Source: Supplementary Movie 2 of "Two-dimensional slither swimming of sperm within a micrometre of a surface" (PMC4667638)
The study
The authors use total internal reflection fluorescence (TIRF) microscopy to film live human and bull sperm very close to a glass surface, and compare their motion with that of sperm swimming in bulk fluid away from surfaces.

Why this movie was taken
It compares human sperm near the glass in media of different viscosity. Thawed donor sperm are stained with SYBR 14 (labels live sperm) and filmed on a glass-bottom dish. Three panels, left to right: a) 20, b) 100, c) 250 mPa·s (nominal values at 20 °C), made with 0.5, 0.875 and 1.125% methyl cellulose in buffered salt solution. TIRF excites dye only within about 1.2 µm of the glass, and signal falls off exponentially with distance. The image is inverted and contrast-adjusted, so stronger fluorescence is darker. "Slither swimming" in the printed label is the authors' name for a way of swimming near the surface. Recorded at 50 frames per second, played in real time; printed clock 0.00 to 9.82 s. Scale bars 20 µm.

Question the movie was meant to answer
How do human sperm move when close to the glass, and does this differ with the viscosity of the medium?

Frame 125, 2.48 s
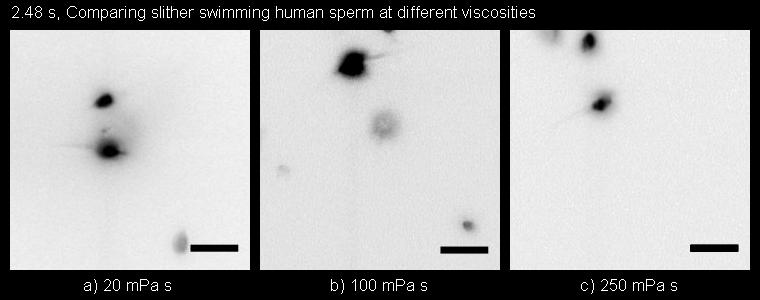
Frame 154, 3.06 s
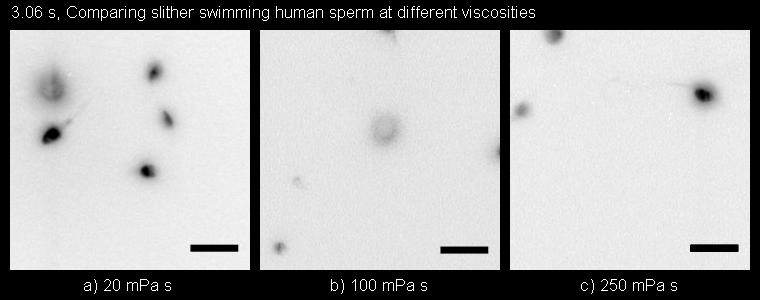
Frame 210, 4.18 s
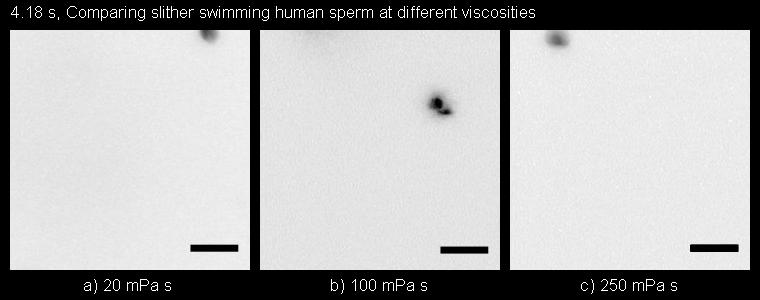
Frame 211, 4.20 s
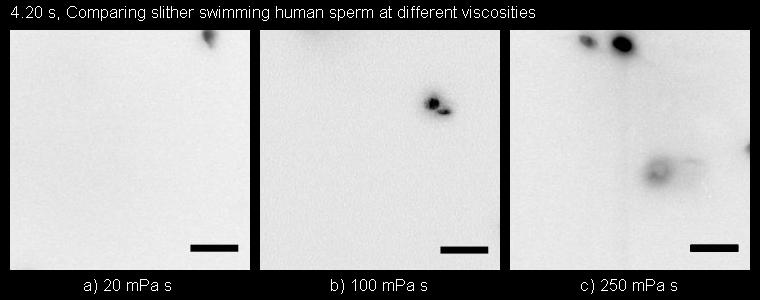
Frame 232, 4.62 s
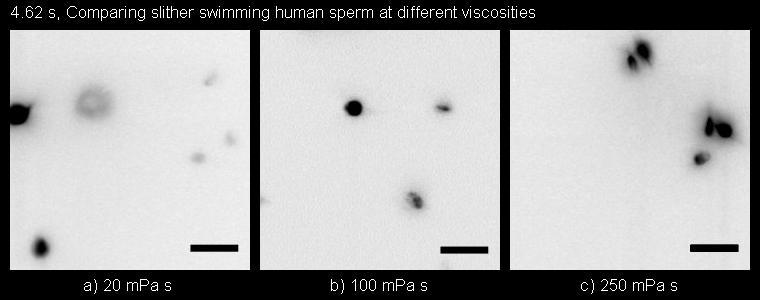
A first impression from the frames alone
Much of the flagellum, not just the head, lies close to the surface while the cell advances. A line nearly 40 µm long trails the head at frame 154 while the cell moves at about 73 µm/s, so it cannot be the midpiece alone. Shorter tail lines also appear at 20 mPa·s. A helical or conical beat should carry parts of the tail out of the thin excitation layer. Inference: the beat is flattened against the glass, a two-dimensional mode distinct from three-dimensional bulk swimming and probably steadier in thick medium.

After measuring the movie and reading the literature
Sperm tail near glass: seen only in parts
In thick fluid one human sperm crossing the glass shows a tail line, but only its first 12 to 27 µm is continuous while a separate far piece appears for a quarter of a second, so the clip does not itself show a tail lying wholly flat, and flat swimming is already the paper's headline claim.

The reader saw a human sperm in the 250 mPa·s panel with a tail line nearly 40 µm long and proposed a beat flattened against the glass. The speed is right, 72.8 µm/s. The line is real, but not one continuous 40 µm line. In 46 of 46 frames, the part joined to the head ends 12-27 µm behind the head centre. The rest is a separate piece, seen in frames 153-164 and then gone. It falls from 35 to 55 µm behind the head while hardly moving over the glass in frames 157-164. This is one event in one cell. A second cell in that panel shows a longer curved line, about 30 µm, by eye, which speaks for more continuous contact.

No test here gives the tail's height, so the cause is inferred. The likeliest reading, about even odds, is a largely flattened beat with leftover out-of-plane bending. Motion blur was tested. A blurred tail should keep its summed signal, yet the gap holds none (-2.6 ± 3.0 units, against 31.3 ± 2.5 for the distal piece), and an artificial blurred line of that strength was recovered. The gap baseline is slightly negative in the wider strip, so this weakens blur without excluding it. Against my reading, the piece is slow: at the paper's roughly 15 Hz head beat (Fig. 5h) it would span several beats. A stray tail or debris therefore keeps about 20%.

A caution applies to visibility as evidence. In human Movie 4, the one head I quantified spreads to a half-width of about 12 µm and still carries roughly half of its sharp-state signal, where a 549 nm layer should leave almost none. Leaky or scattered light is inferred; display contrast and clipping are caveats. At 20 mPa·s one cell goes in and out of focus with its tail sharp while its head is defocused.

The main idea is the source paper's title and abstract, with a continuous tail line and planar beating in its text and schematics. Its identified whole-tail sequences are bull; human Fig. 5 measures heads only, and the human panel of Fig. 6 shows heads. Later holography found that human sperm near a boundary keep a non-planar beat, and discussed the source claim.

I class this as already in the source paper. What remains is a modest caveat: the focal human cell shows steady proximal and brief distal visibility, not full-length confinement. Tail-membrane dye with 3D imaging at each viscosity would settle it.

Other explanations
1. The segment is another cell's tail dipping down, or debris (about 20%). For: nearly still on the glass in frames 157-164; no continuous link to the head; too slow for a 15 Hz bend. Against: in frames 153-157 it moves and curves in line with the tail, vanishes within 0.24 s, and 55 µm fits one human cell (established knowledge).
2. Fully planar beat, whole tail in the layer, gap from 20 ms motion blur (about 15%). For: the tail is faint. Against: the integration and injection test found no blurred signal in the gap. Blur wider than ±8 µm, or a shape leaving the strip, was not tested.
3. Ordinary 3D swimming near glass with brief contact, no flattened mode in this cell (about 10%). For: at 20 mPa·s, 1 cell changes from sharp head to an 11-12 µm disc and back in frames 372-387, its tail sharp while the head is defocused at 379. Against: in the 250 mPa·s cell the head never becomes a disc and the proximal line persists in all 46 frames.
4. Camera streak or head scatter (under 5%). Against: the line curves, reorients and moves with the cell; readout smear is vertical.

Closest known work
Nearest opened: PMC4667638 (source, opened): same claim, same movie; claims a continuous full-length line, while this one human cell shows it in pieces.
PMC8249298 (passages opened): holography near a boundary; human sperm keep a non-planar beat with travelling torsion waves, and the authors, citing the source, say surface interactions do not make their human sperm swim in a plane. Same: out-of-plane bending near glass. Differs: no TIRF; whether high viscosity was tested was not seen in the passages read.
PMC8387022 (passages opened): viscosity and viscoelasticity suppress rolling in bovine sperm. Different species and method.
PMC6023239 (search summary only): z-excursions travel down the flagellum (mouse named).
Left as new: only the description of one detached distal segment in one human cell under high viscosity, cause untested.

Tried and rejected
Viscosity trend in tail length: a small excess at 12-20 µm for 250 mPa·s disappears beyond 20 µm; panels differ in contrast and halo, so no trend is claimed. Apparent tail at 40-57 µm, frames 137-150: a second head. Bull comparison beyond 20 µm: the null is polluted by neighbours and stuck debris, so the measure missed tails visible by eye and its null result does not count. Minimum-cost tracing, frames 454-470: negative values from background subtraction. Automatic clip cuts over-split the movie. Movie 4 centres in a check were approximate, remeasured in a check. Motion blur as the main cause of the gap: tested and weakened, not excluded.

